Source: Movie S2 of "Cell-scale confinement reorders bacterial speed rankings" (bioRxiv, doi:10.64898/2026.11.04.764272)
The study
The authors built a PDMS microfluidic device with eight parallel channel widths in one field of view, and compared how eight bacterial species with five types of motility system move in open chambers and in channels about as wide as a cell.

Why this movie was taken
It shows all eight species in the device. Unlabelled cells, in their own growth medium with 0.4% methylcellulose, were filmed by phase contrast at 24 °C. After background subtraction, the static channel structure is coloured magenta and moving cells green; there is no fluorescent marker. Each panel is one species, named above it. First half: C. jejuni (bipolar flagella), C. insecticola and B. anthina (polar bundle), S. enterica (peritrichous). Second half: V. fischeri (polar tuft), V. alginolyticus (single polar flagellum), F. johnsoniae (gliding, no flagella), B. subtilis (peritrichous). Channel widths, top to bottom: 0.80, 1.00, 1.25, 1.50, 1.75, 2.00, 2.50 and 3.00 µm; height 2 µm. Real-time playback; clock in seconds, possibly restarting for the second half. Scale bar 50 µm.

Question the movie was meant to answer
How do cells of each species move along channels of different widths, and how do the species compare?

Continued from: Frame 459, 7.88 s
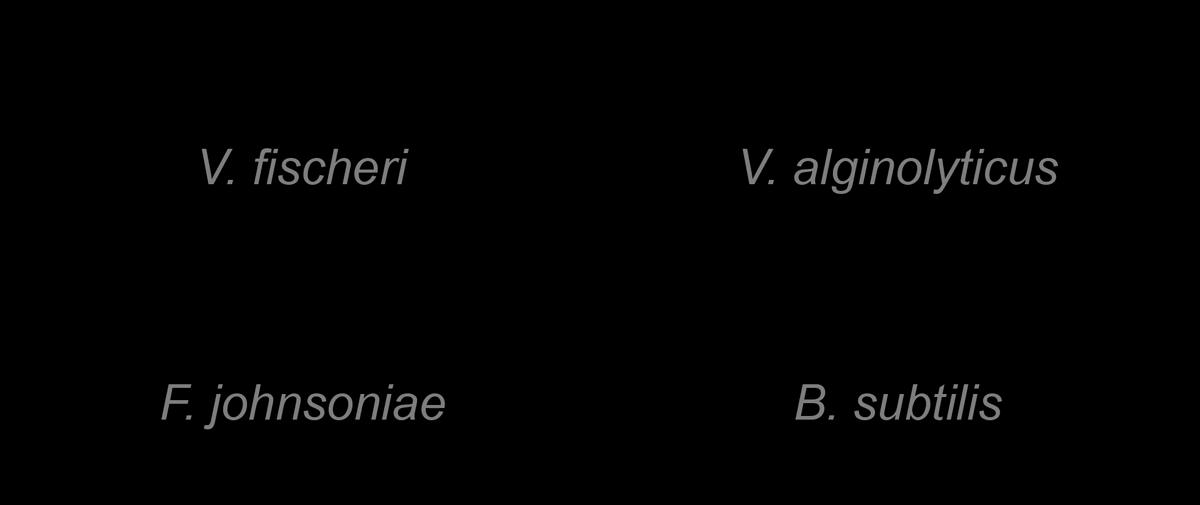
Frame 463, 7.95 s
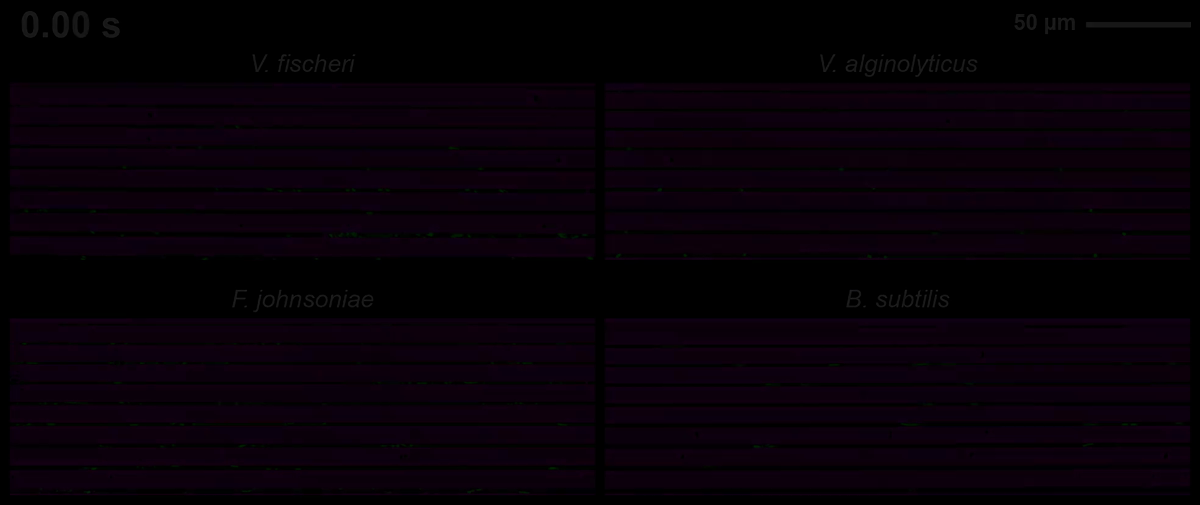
The second set of cells is now visible, and its clock restarts at zero. This single frame shows where cells have entered, not how they move. *F. johnsoniae* occupies every channel, including the extra one narrower than 0.80 µm, so its slender, flagella-free body can enter tight spaces; traction from both walls, if it happens, should appear as slow, steady creeping.

*B. subtilis* lies lengthwise as elongated bodies, about 5 µm long and some apparently longer, probably long cells or undivided chains. Most are in channels from 1.00 µm upward. In the 0.80 µm channel there are only two faint spots several micrometres apart, perhaps the ends of one long cell, and none is seen in the narrower one. That fits the tight-fit concern raised earlier, but chance loading could explain it too.

*V. fischeri* is sparse in the narrower channels and crowded in the 2.50 µm one, while *V. alginolyticus* appears as a few scattered, short cells. Cell density and loading also shape these patterns, so occupancy alone cannot rank motility.

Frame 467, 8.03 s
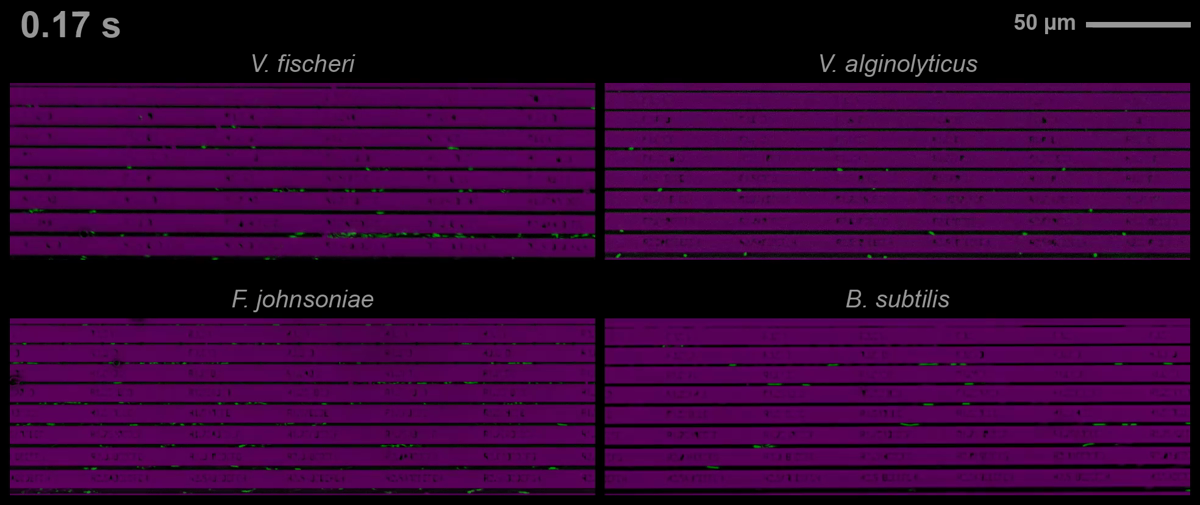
*V. fischeri* is the clearest swimmer of this set so far. Over the last 0.1 s of a 0.17 s interval on the movie's clock, a cell in a mid-width channel and others in wider ones each advance about 4–7 µm, roughly 45 µm/s or more, some in opposite directions within the 3.00 µm channel. That argues against shared drift and fits thrust from a rotating polar tuft. Other neighbours barely shift, and cells at the edge of the 2.50 µm channel's crowd cannot be matched reliably.

*V. alginolyticus* is quieter than its fast polar motor would suggest: most cells stay within about 1 µm, with one in a wide channel moving near 14 µm/s. Others could be slow, paused or adherent, so my reversal prediction remains untested.

*F. johnsoniae* keeps its arrangement, as expected for a glider that would cover well under 1 µm here. *B. subtilis* also mostly holds place, with a few shifts of 2–5 µm in one fairly narrow channel, so some of its bundles may be pushing. No reversal is evident.

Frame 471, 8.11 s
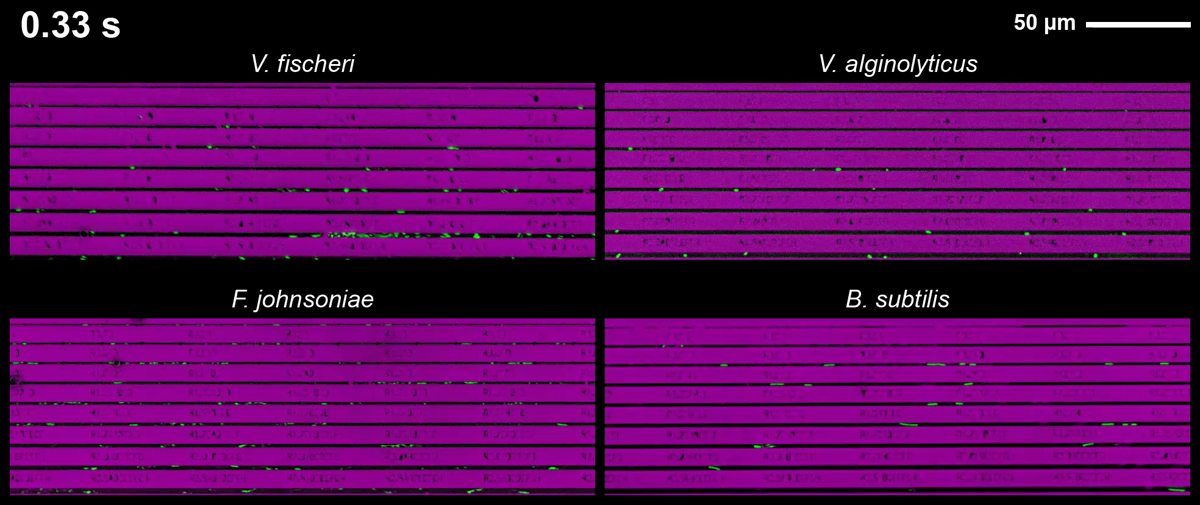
Peritrichous flagella are pushing *B. subtilis* too. In the 1.00 µm channel, several elongated cells advance steadily by about 3–5 µm over 0.16 s on the movie's clock, roughly 20–30 µm/s. Since others go the opposite way, they are not being carried by flow. Several cells elsewhere, including in wider channels, barely move. Its bundles can therefore overcome wall drag at speeds like those of *S. enterica* or above, probably by trailing behind the body.

*V. fischeri*'s polar tuft drives faster swimming. In the 3.00 µm channel one cell covers almost 14 µm (about 85 µm/s) while others move the opposite way at 60–80 µm/s; one in the 2.00 µm channel covers about 10 µm (near 60 µm/s), and one in the 1.00 µm channel only about 3 µm (near 20 µm/s). Wall drag could explain the difference, but so few cells cannot show it.

*V. alginolyticus* is slower: several cells shift about 1–2.5 µm, or 6–15 µm/s, while others do not move, so its motors are working in at least some cells. *F. johnsoniae* shows no resolvable gliding, as expected this briefly.

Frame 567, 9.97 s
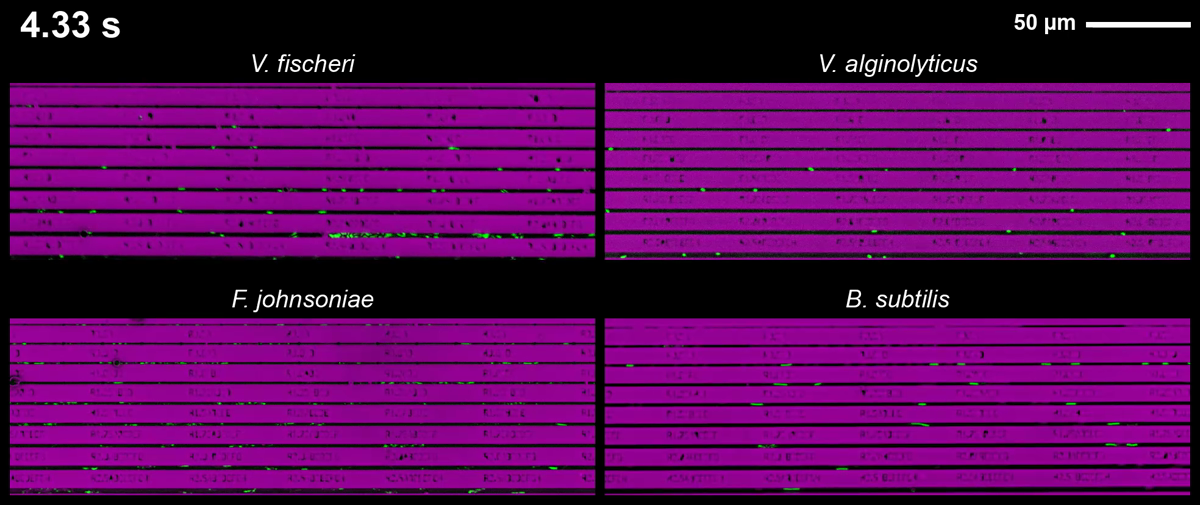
*B. subtilis* swims fastest where it has most room. In the 3.00 µm channel, one elongated cell runs about 180 µm in one direction over these 4 s, at roughly 40–50 µm/s, about twice the usual narrow-channel speed. Weaker wall drag probably contributes, but width is not everything: one in the 1.75 µm channel barely progresses. In the 2.50 µm channel, a cell advances about 65 µm, backs up about 12 µm from 3.4 s on the movie's clock, then resumes, so a brief reversal need not cost much ground. In the 1.00 µm channel, oncoming cells meet and several turn back.

*V. alginolyticus* already shuttles. Cells in middle and wide channels run at about 5–8 µm/s, and several reverse, for instance one in the 1.75 µm channel near 0.6 and 3.2 s. Its motors clearly switch, but thrust is low or drag high.

*V. fischeri* turns back repeatedly in many channels, while its dense 2.50 µm crowd stays.

*F. johnsoniae* mostly keeps its arrangement, but a few cells creep 2–4 µm at up to about 1 µm/s. Two in the 2.50 µm channel go opposite ways while others stay fixed, which suggests slow gliding rather than drift.

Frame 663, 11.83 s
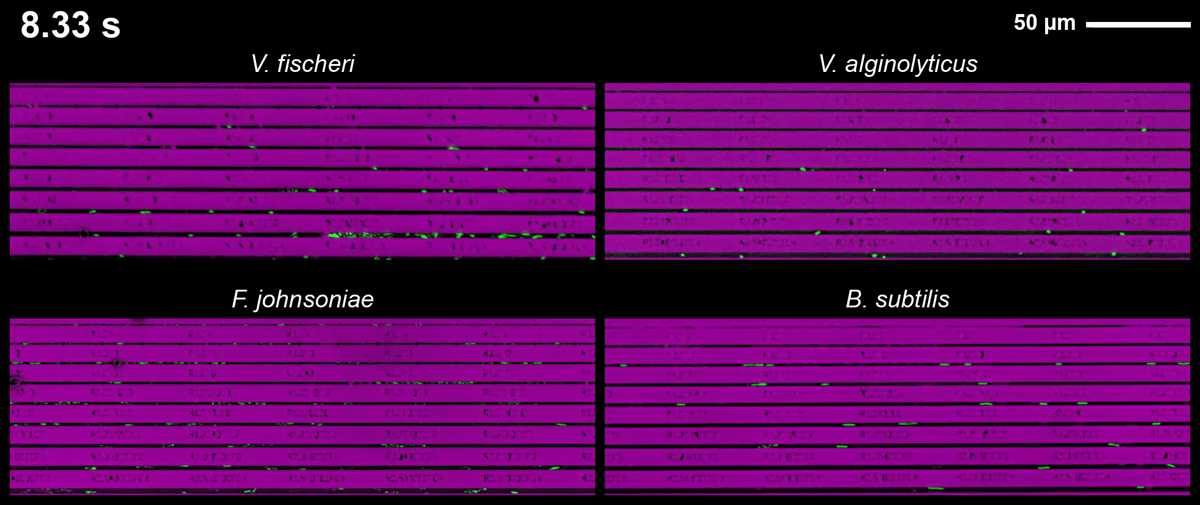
Long *B. subtilis* cells can reverse without obvious turning. In the 3.00 µm channel, an apparently single elongated cell swims about 45 µm one way at roughly 30 µm/s, reverses near 6 s on the movie's clock, then returns at about 50 µm/s past its starting place. At over twice the channel width, its body probably could not swing around easily, so the bundle may have reformed at the opposite end, as I inferred for *S. enterica*.

Both vibrios shuttle between walls, as motor switching predicts. A *V. alginolyticus* cell in the 1.50 µm channel backs about 8 µm, turns at 6.4 s, goes forward 8 µm, and turns again at 7.7 s; others run steadily at 6–10 µm/s. Two cells in the 1.75 µm channel converge, touch near 7 s and separate; they could have reversed or slipped past each other. *V. fischeri* is faster: in the 1.25 µm channel one cell zigzags four times within about 28 µm, and another in the 0.80 µm channel comes in and backs out several times.

The 2.50 µm crowd of *V. fischeri* persists. Nearly all *F. johnsoniae* cells move less than 2 µm, with one in the narrowest channel creeping about 3 µm.

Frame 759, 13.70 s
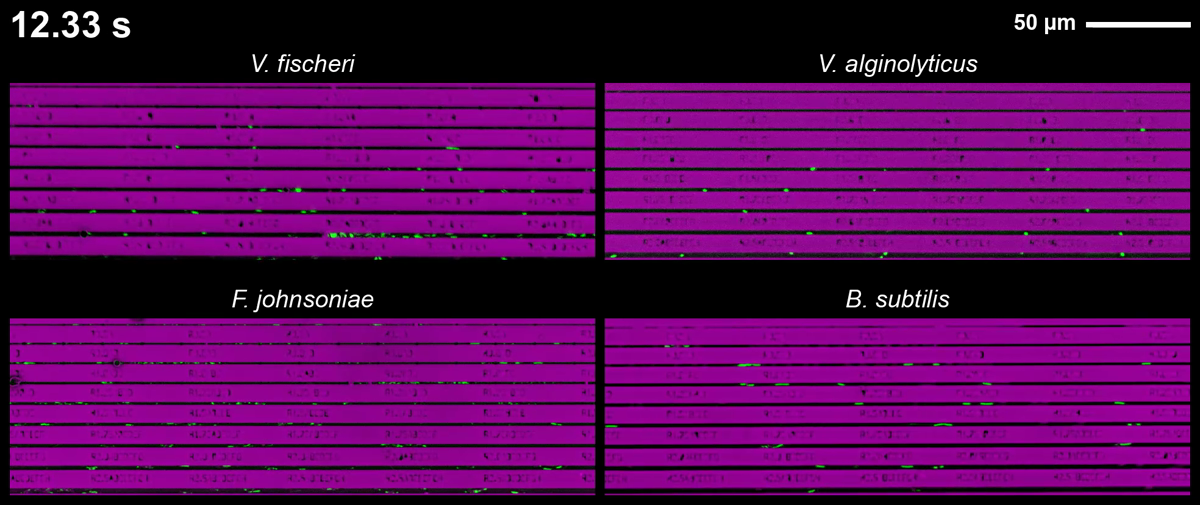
Polar flagella let both vibrios change direction without turning around. In the 1.00 µm channel, a lone *V. fischeri* cell advances about 16 µm at 6 µm/s, stalls between about 11.0 and 11.7 s on the movie's clock, then backs up 5 µm. Motor switching probably explains this. In the 1.25 µm channel, another runs at about 20 µm/s and then parks, while a neighbour stays fixed. In the 1.50 µm channel, one *V. alginolyticus* cell backs about 4 µm, then moves forward 9 µm, reversing near 10 s; any flagellar flick is invisible.

*B. subtilis* enters even the 0.80 µm channel under its own power: one cell swims in at about 30 µm/s from 9.5 s, reaches the long body stuck there, pauses about 0.5 s, and swims back out at a similar speed. In the 1.00 µm channel several cells run into one spot and pile up, probably jammed. In the 3.00 µm channel two cells pass each other, each covering more than 100 µm at about 40 µm/s.

Most *F. johnsoniae* cells hold position, though a few creep 2–4 µm. Steady gliding at the 1.7 µm/s measured on glass [PMC8986121] would shift them farther, so adhesion or intermittent gliding is more likely.

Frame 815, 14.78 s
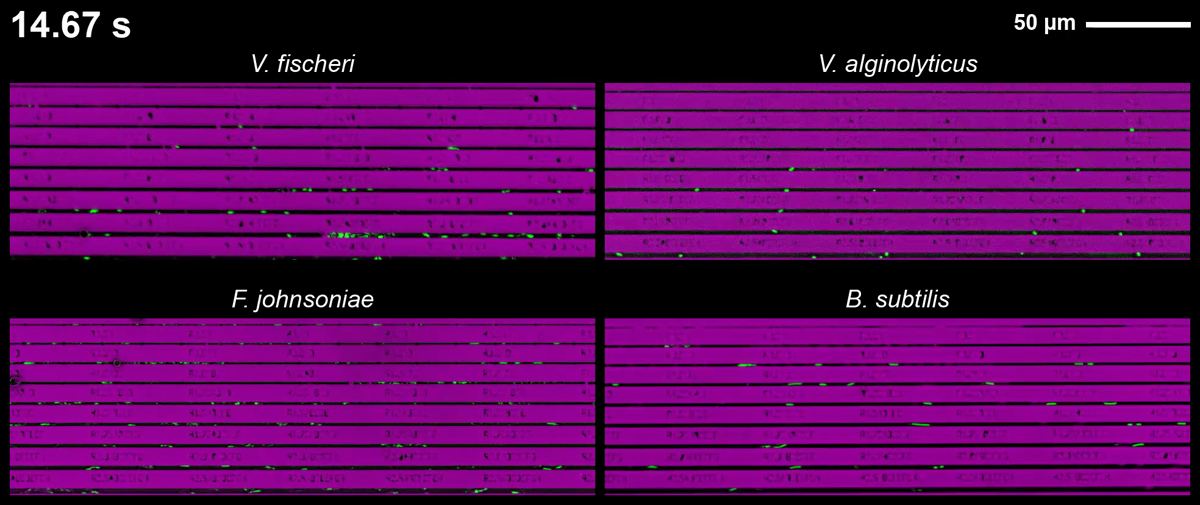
*V. alginolyticus* keeps reversing between walls, but not clearly faster than a peritrichous swimmer. In the 1.75 µm channel, one cell advances about 4 µm over nearly 2 s, then backs about the same distance within roughly 0.4 s on the movie's clock. The difference need not mean that pulling is stronger than pushing: the same cell had earlier advanced in that direction at about 7 µm/s and was slowing before it turned, perhaps against the wall. In the 3.00 µm channel, a cell turns back within about 0.4 s and runs about 14 µm; with that much room, a true turn is possible. Turnarounds in this species mostly cost a few tenths of a second, much like those of *S. enterica*, so the lack of a bundle to rebuild gives no obvious advantage at this time resolution. A pair in the widest channel stays fixed, probably adherent.

*B. subtilis* keeps reversing in the 1.25–1.75 µm channels, while the long body stuck in the 0.80 µm channel stays put, so entry there does not guarantee propulsion. *V. fischeri*'s 2.50 µm crowd persists, and most *F. johnsoniae* cells hold position, with only rare shifts of 2–3 µm.

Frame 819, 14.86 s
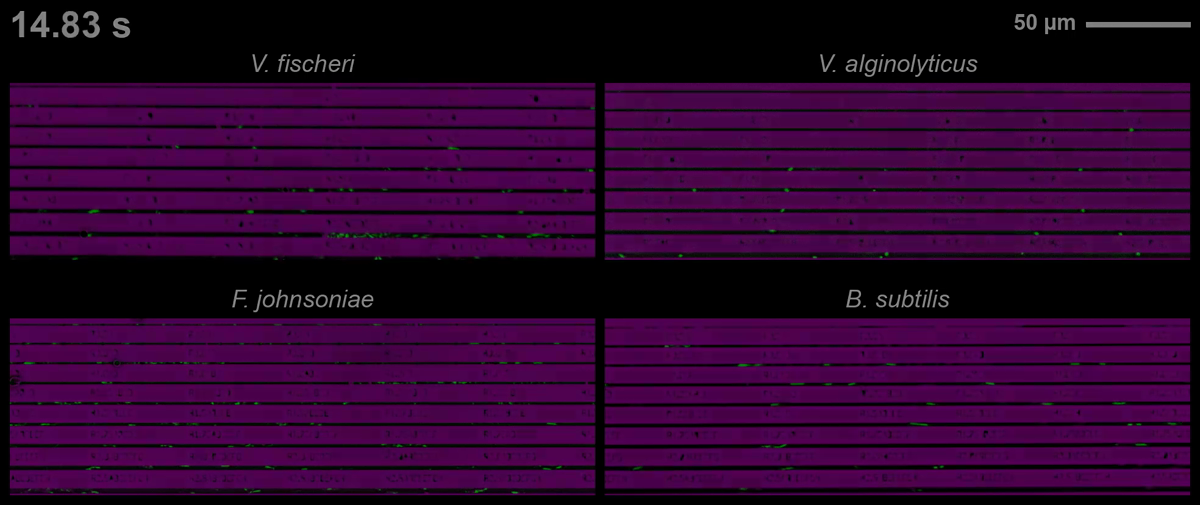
No species clearly changes behaviour in this last 0.16 s on the movie's clock, and the dimming is the movie fading out. *B. subtilis* bundles keep pushing in opposite directions. A cell in the 1.00 µm channel moves about 6 µm (near 35 µm/s), and one each in the 1.50 and 2.50 µm channels about 7 µm (near 45 µm/s), so within this glimpse a narrower channel need not mean a slower cell. Other cells barely shift, so motor or bundle state must matter too.

*V. fischeri* has one widest-channel cell moving near 35 µm/s, while a fixed pair and the crowd persist. *V. alginolyticus* cells shift about 1 µm or less, or up to 1.5 µm, fitting the earlier 5–10 µm/s.

*F. johnsoniae* does not measurably move, as expected this briefly; over seconds, a few cells crept at up to about 1 µm/s. Overall, flagellar layout alone does not predict performance under confinement: both peritrichous species swim and reverse, while polar ones range from creeping to fast. Flagellar wrapping remains untested.

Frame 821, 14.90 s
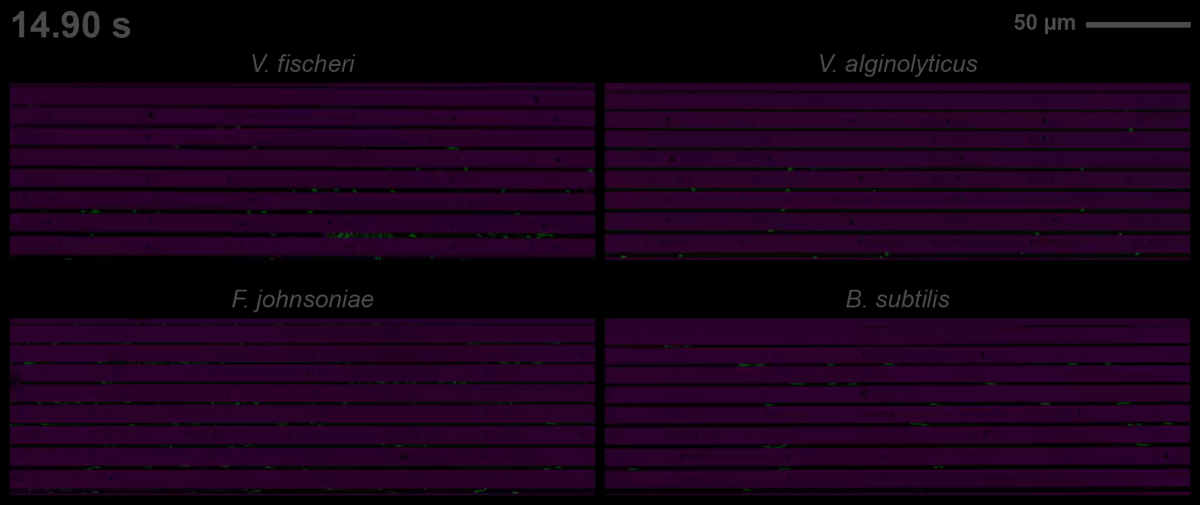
*V. fischeri*'s polar tufts are still producing strong thrust as the movie fades out. In one middle channel, two cells move away from each other by about 3 and 4 µm in 0.07 s on the movie's clock, roughly 45–55 µm/s if matched correctly, while a third cell in the same channel stays put. Flow cannot explain opposite headings, and a shared wall spacing cannot explain why one cell stops, so adhesion or motor state probably differs between neighbours. My last note, which picked out one swimmer in the widest channel, understated how active this species remains elsewhere.

*V. alginolyticus* and *B. subtilis* show only small shifts, too brief to refine their speeds, and *F. johnsoniae* does not measurably move. No reversal is evident in any species. The movie therefore ends with the same picture: several flagellar layouts can work between close walls, individual cells vary widely, and the filaments' arrangement, including any wrapping, stays unseen.

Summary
Flagellar motors turn helical filaments that push each cell against fluid and wall drag. *F. johnsoniae* instead glides using surface adhesins, as known from other work. Times follow each half's clock.

In the first half, *C. jejuni* runs straight for up to the whole view, typically 30–50 µm/s at every listed width down to 0.80 µm, beside a few stuck cells. *S. enterica* typically swims at 14–17 µm/s (up to about 37) and reverses even in a channel narrower than 0.80 µm (near 5.4 s; in 0.80 µm, after a stall at 13.2–13.8 s). *C. insecticola* moves slowly, usually 3–6 µm/s with frequent reversals, and one cell runs 60 µm at 14 µm/s; its 0.80 µm file loosens by 8 s and re-forms by 12 s. *B. anthina* hardly moves below 2 µm width, but a few cells swim in wider channels at up to 14 µm/s.

In the second half, *V. fischeri* ranges from stationary to about 85 µm/s and turns back repeatedly. *V. alginolyticus* shuttles at about 4–10 µm/s. *B. subtilis* swims at about 15–50 µm/s, reverses near 6 s in the widest channel, and enters and leaves the 0.80 µm channel (9.5–12.2 s). Most *F. johnsoniae* cells stay put; a few creep 2–4 µm, at up to about 1 µm/s, in opposite directions.

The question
The movie answers much of it for the channels. *C. jejuni* is the fastest in the narrowest listed channels, followed by *V. fischeri*, *B. subtilis* and *S. enterica*; *V. alginolyticus* and *C. insecticola* are several times slower, *B. anthina* is nearly stopped where it is tight, and *F. johnsoniae* creeps at most. Width has little effect on typical speed in *C. jejuni*, *S. enterica*, *C. insecticola* or *V. alginolyticus*. *B. subtilis* seems to gain speed with room (about 18 µm/s in 1.00 µm to 37 in 3.00 µm, few cells), and *B. anthina* gains motility. Neighbours at one width still differ greatly. Key frames are 2.02–6.91 s and 8.11–14.78 s (movie time).

There are limits. Nine channels are visible, one more than listed: the uppermost is narrower than 0.80 µm. Background subtraction hides cells that sit still, so non-movers are undercounted. Non-swimming cells in some *S. enterica* channels drift together at 1–2 µm/s, so weak flow may carry slow cells, although opposite headings rule it out for the fast ones. Open chambers are not shown, and flagellar wrapping is invisible.

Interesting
1. *S. enterica* and long *B. subtilis* cells turn back where swinging around looks difficult, usually losing a few tenths of a second. Labelled *Salmonella* in 1 µm passages rebuilt its bundle at the opposite pole without turning [PMC12820085], so this is probable for *S. enterica* and a guess for *B. subtilis*. Labelled filaments would test it. A *cheY* mutant would not be a clean test, because such *E. coli* still reverse when jammed [PMC7326100].

2. *C. insecticola* and *B. anthina* both carry a polar bundle, yet only the first keeps moving in tight channels. In other work *C. insecticola* wraps its filaments in narrow passages, whereas *B. anthina* does not and barely moves [PMC12820085]. That fits, but adhesion to the walls could also hold *B. anthina* here. Staining filaments while varying width and wall coating would separate these.

3. One *S. enterica* cell stalls twice at the same place in the narrowest channel, for about 0.9 s and then 2 s, while its other turns are quicker. A local narrowing or sticky spot may trap it until the bundle reverses. Confidence is moderate, since it is one cell; mapping the channel walls and tracking many cells past that site would test it.

